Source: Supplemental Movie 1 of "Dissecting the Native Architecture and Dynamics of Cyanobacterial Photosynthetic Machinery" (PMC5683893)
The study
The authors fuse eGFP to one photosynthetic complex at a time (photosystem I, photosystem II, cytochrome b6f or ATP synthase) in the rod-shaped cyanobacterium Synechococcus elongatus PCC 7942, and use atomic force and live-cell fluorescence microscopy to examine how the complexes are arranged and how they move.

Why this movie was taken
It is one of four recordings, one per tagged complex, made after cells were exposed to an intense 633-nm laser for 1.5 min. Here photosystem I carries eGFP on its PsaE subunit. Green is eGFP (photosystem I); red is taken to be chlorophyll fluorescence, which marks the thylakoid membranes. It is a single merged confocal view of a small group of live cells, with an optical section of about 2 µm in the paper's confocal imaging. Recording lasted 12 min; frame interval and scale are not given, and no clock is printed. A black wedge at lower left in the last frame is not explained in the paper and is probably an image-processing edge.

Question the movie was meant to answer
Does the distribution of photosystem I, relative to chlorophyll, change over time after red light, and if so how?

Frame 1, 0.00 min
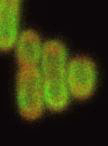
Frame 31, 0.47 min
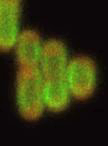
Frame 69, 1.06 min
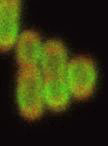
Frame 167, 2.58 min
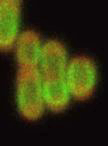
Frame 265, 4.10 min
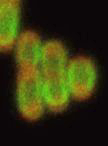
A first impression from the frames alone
Photosystem I draws back from cell poles relative to chlorophyll over minutes, fast at first and then slowing. Frames: six poles in four cells shift the same way. PsaE-eGFP falls while chlorophyll fluorescence rises, and several flanks do the opposite. The earlier notes put the loss in the photosystem I-to-chlorophyll ratio at about 20% at the middle cell's pole by 4.10 min and 25% by 10.20 min. Knowledge: cyanobacterial reaction centres are usually almost immobile, so minute-scale zoning would be notable. Inference: opposite trends in the two signals rule out eGFP bleaching as the only cause. A slow tilt or a change in chlorophyll yield remains possible, and there is no pre-light frame or unexposed cell.

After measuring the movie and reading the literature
Photosystem I retreats from two cell ends
In a movie taken after intense red light, tagged photosystem I clearly pulls back from 2 of 7 measurable cell ends within minutes while chlorophyll stays put, as the authors reported for one end, but one end in an untreated control movie does the same.

What counts against the finding comes first. Photosystem I (PSI) retreats clearly from 2 of 7 measurable poles, not six, and 1 of 4 poles in the paper's unexposed PSI movie does much the same. No pre-light frame, z-stack or second exposed PSI movie exists here, so the cause cannot be tested in these cells.

What is seen is still real signal change. The eGFP-to-chlorophyll ratio falls at six of seven poles over 10 min, by 10-26%, with any reasonable mask. The field barely drifts, total eGFP falls about 2%, and nothing is saturated or repeated.

The ratio falls for different reasons. At the middle cell's lower pole and the fourth cell's end, the bright eGFP crescent moves about 2 px inward relative to chlorophyll, which holds or moves slightly outward. A faint eGFP shell stays outside, so the shift at the half-maximum level is only about 1 px. At both right-cell ends eGFP hardly changes and chlorophyll brightens. At the left rod's top both signals move inward, so the cell shifted or tilted. At its bottom eGFP rises. 'Fast then slow' fits the two clear poles, with time constants near 1.2 and 0.7 min; one partly returns.

The same edge test in other movies is mixed. Unexposed cytochrome b6f cells are flat at 6 of 6 poles, and PSII cells show no retreat at 2 of 2. One of three exposed ATP synthase poles reaches about 2 px. In the unexposed PSI movie, one pole separates by 2.2-2.8 px, beginning after about 4 min, and the pole facing it shows a weaker shift. That movie is losing focus, so it cannot prove that PSI moves without red light; it does remove the clean contrast that a red-light claim needs.

The paper reports the core result. It states that PSI-eGFP moved inward in contrast to chlorophyll, puts an arrowhead on this same pole in Figure 8A, and plots the separating edges in Figure 8B. It attributes this to PSI lying in inner thylakoid layers. A later paper cites the work as fast reorganisation and suggests extreme irradiance or a few specific cells. Supplemental Figure 9 could not be displayed.

Little is left as new: the retreat is local to some poles; no measurable free flank moves inward by more than 0.2 px; and the motion saturates although Figure 8B draws a straight line. Redistribution at two poles is the best description. Red light as its cause, the destination of the lost signal and any mechanism are untested.

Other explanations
1. Slow tilt or focus change acting on two signals with different layer positions, about 25%. For: left-top chlorophyll edge moves 1.9 px with the eGFP; the defocusing unexposed PSI movie gives a similar retreat; optical section is about 2 µm. Against: chlorophyll does not move inward at the two clear poles and the change saturates within minutes. A z-stack would decide; none is available.
2. Redistribution driven by the continuous 488-nm imaging or by spontaneous change, not by the red light; about 35% as the cause, given that redistribution is real. For: the unexposed PSI pole. Against: 0 of 6 unexposed b6f poles, though that is another complex and a slower frame rate.
3. Chlorophyll-side change only, about 12% overall, but the main cause at 2 of 7 poles (right cell). For: cap chlorophyll rises 1-14% at 7 of 7 exposed PSI poles and 3-24% at exposed PSII, ATPase and b6f poles; Figure 6 marks chlorophyll zones. Against: eGFP itself moves at the two clear poles.
4. eGFP bleaching or display scaling, about 3%. Total eGFP falls about 2% and bleaching would not translate an edge.
5. The authors' all-round wording, 'toward the cytosol'. No free flank line moves inward by more than 0.2 px (eight lines, three cells); flanks that touch neighbours could not be measured.

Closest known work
Nearest: PMC5683893 (opened, source): same movie, same pole, same conclusion. Left as new: only the pole-by-pole count, the time constant at two poles, and the similar pole in its own control.
PMC7693714 (opened at passages): cites Casella 2017, Sarcina 2006 and Tamary 2012 as fast reorganisation in minutes under very high light; contrasts it with microdomains stable over minutes in Synechocystis PSI-YFP and suggests non-physiological irradiance or a few specific cells. No polar measurement in passages read.
PMC8154081 (opened at passages): FLIM in S. elongatus; PSI enriched in inner layers, PSI-rich pockets keep their place over about 30 min. Not intense red light.
PMC8393233 (opened at passages): Synechocystis PSI-YFP under acute high light; relative PSI fluorescence rises in the first 30 min. No polar retreat in passages read.
Sarcina et al. 2006 (not opened; known through the source): red light moves chlorophyll fluorescence into zones.

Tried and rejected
A 9-px axis cap measure gave unstable body values and crashed on the PSII movie; replaced by capsule masks. Drift, bleaching, saturation and repeated frames: negligible in the main movie. Exponential fits were meaningless at middle-top and right-lower; no kinetics claimed there. The first left_upper flank line jumped between structures and was replaced by eight new lines. My first report said the controls lean towards a light effect on PSI; running the same edge test on the controls overturned that. The red cell in the ATPase movie, judged GFP-free by colour only, is not used as a control.

